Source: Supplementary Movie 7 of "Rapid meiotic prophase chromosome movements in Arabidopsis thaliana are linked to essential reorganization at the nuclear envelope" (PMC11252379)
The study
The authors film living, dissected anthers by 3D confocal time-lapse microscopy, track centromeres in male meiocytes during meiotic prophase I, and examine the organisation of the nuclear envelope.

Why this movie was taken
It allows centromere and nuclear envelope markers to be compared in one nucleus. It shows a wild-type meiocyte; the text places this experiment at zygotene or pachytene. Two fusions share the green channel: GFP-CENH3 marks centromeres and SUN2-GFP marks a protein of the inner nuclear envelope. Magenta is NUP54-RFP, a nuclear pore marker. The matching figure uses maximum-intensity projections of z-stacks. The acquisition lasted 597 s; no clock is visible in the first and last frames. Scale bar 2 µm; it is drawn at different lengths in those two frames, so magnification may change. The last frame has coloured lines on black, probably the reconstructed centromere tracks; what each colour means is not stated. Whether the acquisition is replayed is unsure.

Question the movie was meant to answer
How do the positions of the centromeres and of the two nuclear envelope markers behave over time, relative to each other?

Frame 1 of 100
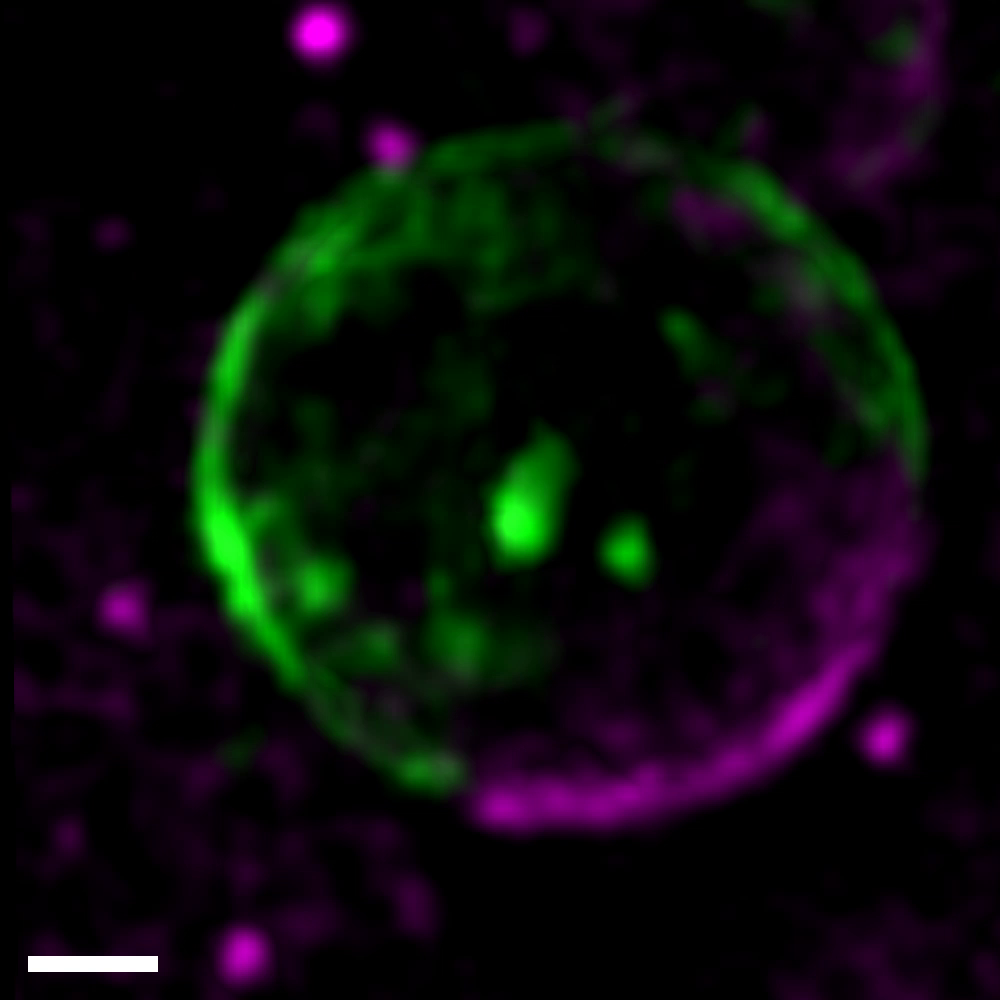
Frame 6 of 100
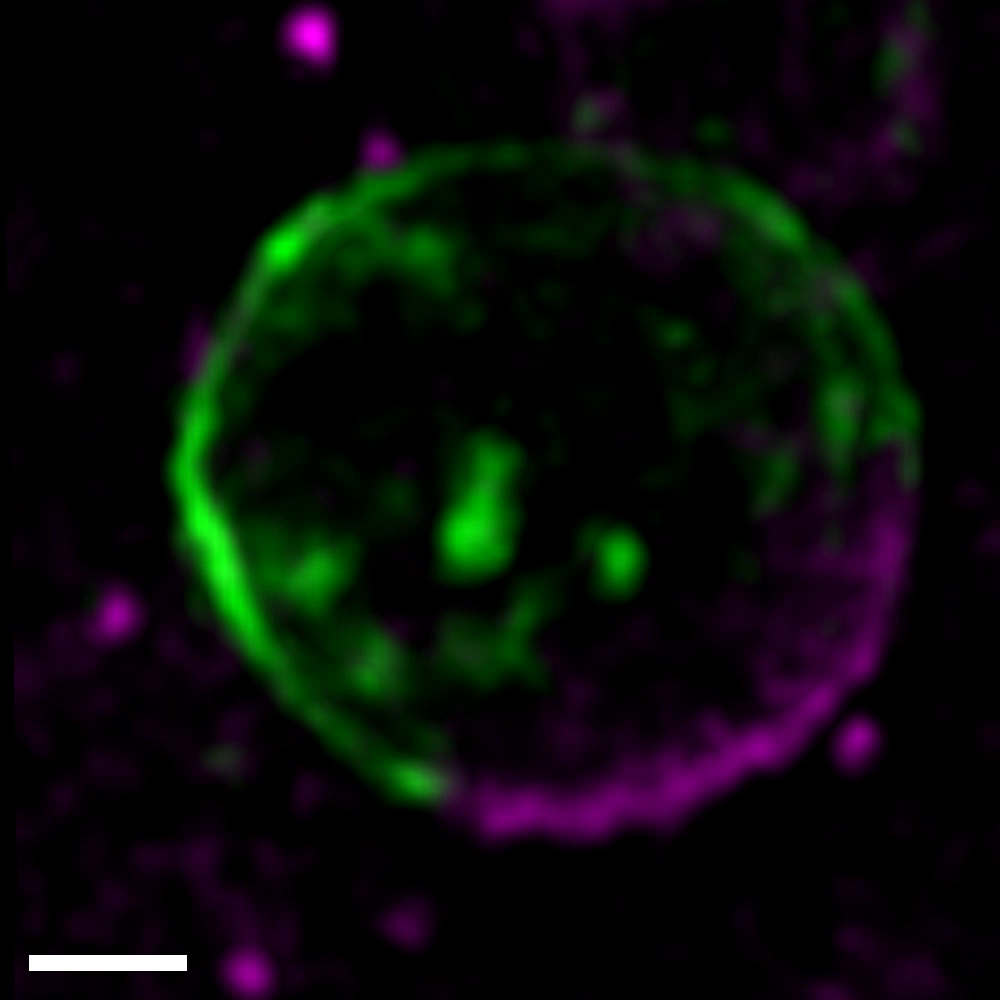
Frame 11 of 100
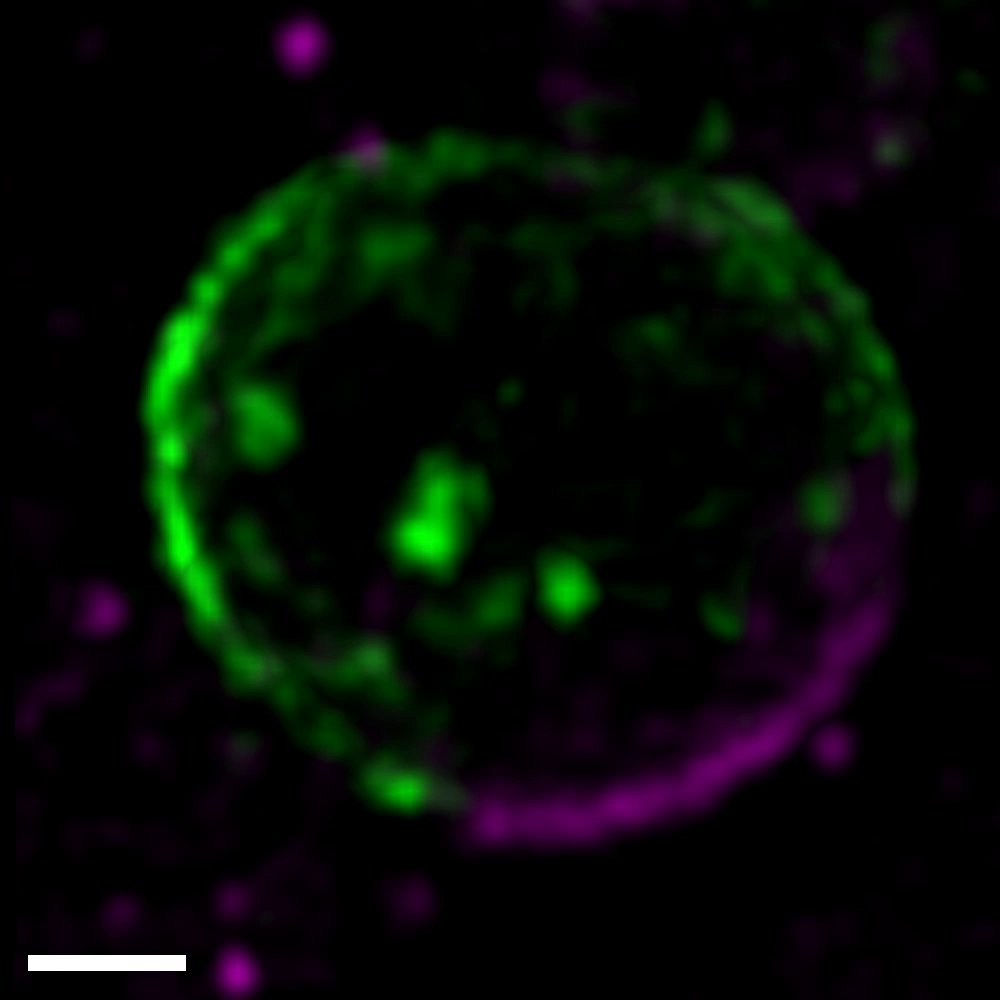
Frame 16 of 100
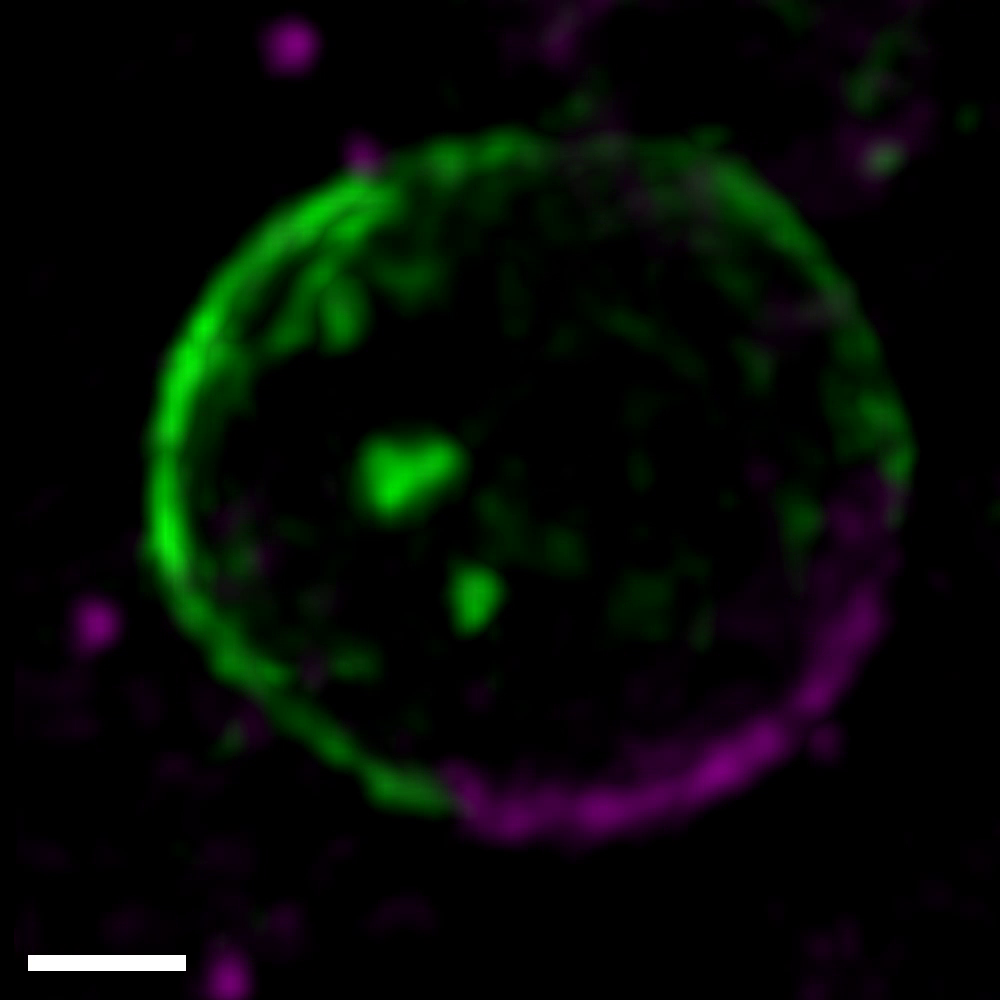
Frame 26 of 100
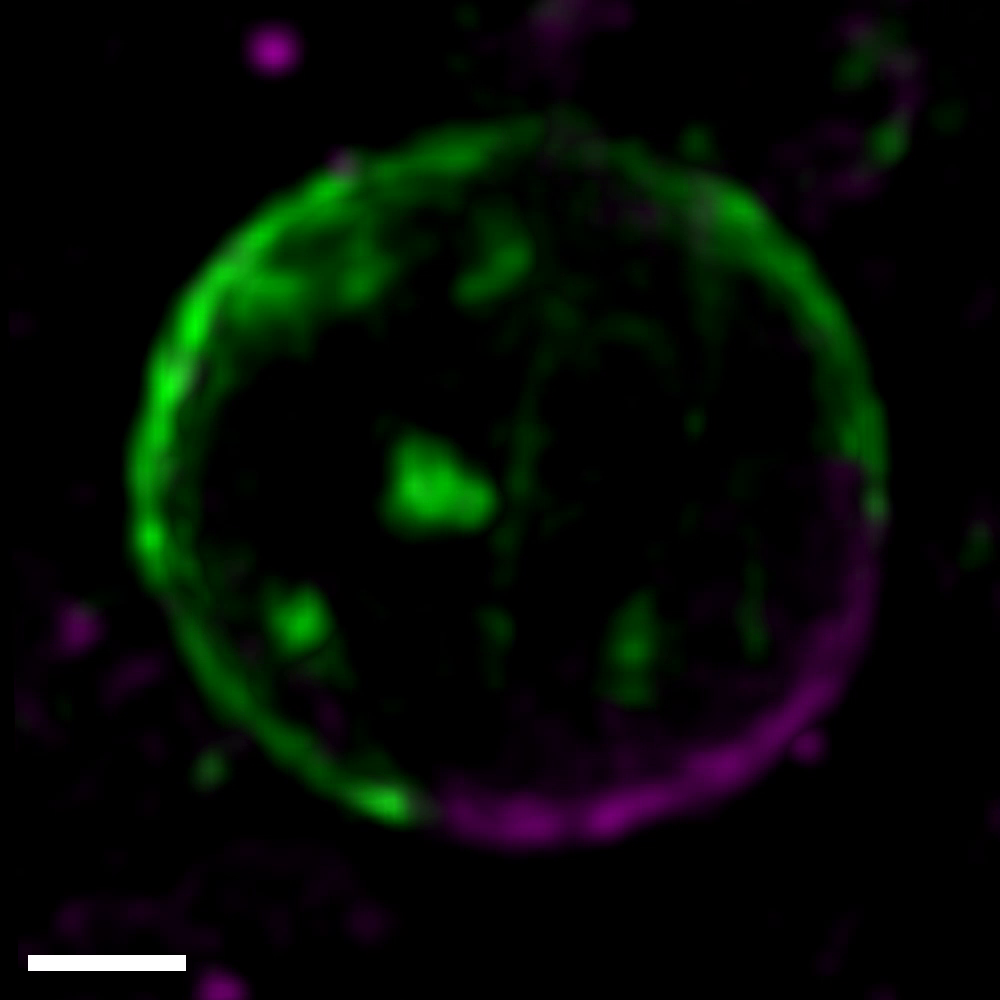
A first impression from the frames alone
Two distant centromeres advance by similar angles although their paths differ in length, which suggests collective rotation. My notes stressed unequal distances in micrometres and so separate pulling. As angles around the drifting nuclear centre, the two long-travelling centromeres look more coherent. Rough estimates from the sheets are about 65 degrees each by frame 16, about 115-130 by frame 31, and about 155 and 190 by frame 46. The angle between them stays near 105-120 degrees and reaches about 145 only at the end. Both SUN2-NUP54 boundaries hold. A loosely coherent chromosome mass may therefore make roughly half a turn inside a stationary envelope, with part of the difference in distance coming from radius. In meiosis generally, SUN-KASH linkage can pass force to chromosomes; one collective torque is my inference.

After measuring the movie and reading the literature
Some centromeres circle alike inside a still nucleus
In one plant cell preparing for meiosis, three of six tracked centromere signals swung the same way inside a nuclear envelope that did not turn, while the other three made no net turn, so there is no proof that the chromosomes rotate as one mass.

The test that would settle this claim, fitting one rotation to true 3D tracks across several meiocytes, could not be run: the movie gives projections of one cell. The substitute, a rigid 3D rotation fitted to projected positions, came out against a whole mass turning together. With four tracks it leaves 0.49 um, which 18% of randomly placed and 50% of same-sense controls match.

The reader's angles are real. After drift correction, the compact centromere advances 68, 116 and 155 degrees clockwise by frames 16, 31 and 46, and the flank centromere 66, 127 and 199. Their separation is 101-121 degrees until the last time point, when it is 147. The nucleoporin arc does not turn; its edges move 10 degrees or less.

How far does this extend? Three of six analysed tracks advance clockwise: these two and the bright central cluster, by 80 degrees. Three of six do not: lilac 6 degrees, teal about -7, mauve none. The non-movers are faint, so they weigh less. One rotation describes the three movers to 0.23 um, better than 23 of 23 randomly placed controls, but 14% of controls that keep a common sense do as well. The fit therefore mostly restates that all three go clockwise. Step angles correlate in two of ten pairs, uncorrected, and not between flank and cluster. The cluster's long axis also turns clockwise, but by about 238 degrees against 75-80 for its position, which does not suit a rigid turn in the image plane.

The flank track crosses the bright SUN2 patch in frames 14-24, where it stands out poorly. Its identity there rests on the authors' link, and they concede that two GFP fusions limit centromere identification.

No other movie gave a measurement (0 of 4 opened). Movie 2 shows centromeres circling in one sense for about 100 s, by eye and with exceptions.

The source paper uses this movie to exclude nuclear rotation and finds centromeres mainly independent. Its speed correlation ignores direction, so a shared sense was not tested. The nearest known case is mouse, where unidirectional nuclear rotation overlies random telomere movement.

Partial, loose circulation inside a still envelope is slightly favoured (about 45%) over independent motions sharing a sense by chance (40%); a tracking effect is possible (10%) and one rigid mass unlikely (5%). The movement is seen; its cause, including any torque or SUN-KASH link, is untested.

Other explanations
1. INDEPENDENT MOTIONS THAT SHARE A SENSE BY CHANCE (about 40%). For: three tracks share a sense one time in four by chance, and the starting pair was chosen as the longest travellers; 3 of 6 tracks have no net turn; controls; the paper reports weak within-cell coordination. Against: 17 of 18 clockwise steps in both red and pink, and the blue axis turns the same way.
2. TRACKING OR PROJECTION EFFECT (about 10%). For: pink lies on the SUN2 patch in frames 14-24, where centre/ring intensity is 105/88, 90/57, 68/53, 69/40, 75/39, against 123/24 at frame 11, so the spot that enters may not be the one that leaves; sampling is 31.4 s; both CENH3 and SUN2 carry GFP, a limit the authors concede; Methods allow track switching after splits. Against: red is isolated for most of the movie and blue is always bright.
3. RIGID ROTATION OF THE WHOLE MASS (about 5%). For: lilac could lie near a tilted axis, and lilac and mauve are faint. Against: the four-track fit leaves 0.49 um, matched by 18% (random placement) and 50% (same sense) of controls; red-pink-lilac 0.50 um, matched by 29% and 65%; red-blue-lilac 0.30 um, matched by 32% and 54%; five tracks 0.50 um, no control run.
4. WHOLE-NUCLEUS ROTATION OR DRIFT: excluded in the image plane. Arc edges move 10 deg or less and drift was removed. Out-of-plane rotation is not measured directly.

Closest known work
PMC4263375 (opened, passages), nearest in kind: mouse spermatocytes show random telomere movement superimposed on unidirectional rotation described as of the entire nucleus, from leptotene/zygotene to pachytene. Same: a shared sense plus individual motion. Differs: mouse; whole nucleus; not shown against a still envelope in the passages read.
PMC11252379 (opened; source): same movie, still envelope, mainly independent centromeres; no angular analysis.
PMC9140367 (opened, passages; review): nuclear rotation in mouse and Drosophila, rapid chromosomal rotations in zebrafish. Differs: no Arabidopsis angular measurement.
The maize work that the source paper cites for nuclear rotation was not opened.
Left as new: only the shared sense of 3 of 6 tracks in one Arabidopsis nucleus whose envelope did not turn.

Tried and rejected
Rigid 3D fits including lilac: never better than controls. Five-track fit: 0.50 um, no control. The 172-run null in a check used 3 starts for controls against 6 for the data, which favours the data; even so about 12% of controls fit as well as the four real tracks. I rely on the equal-start rerun, which has only 20-31 runs per control. Plain displacement vectors of pink and red are anticorrelated (-0.60) because they sit on different sides of the centre. Late mauve detections (after frame 34) are leftover track line and were masked. Automatic extraction of Movie 2 spheres returned no output. Not run: real 3D fit, other meiocytes, correction for autocorrelation of steps.

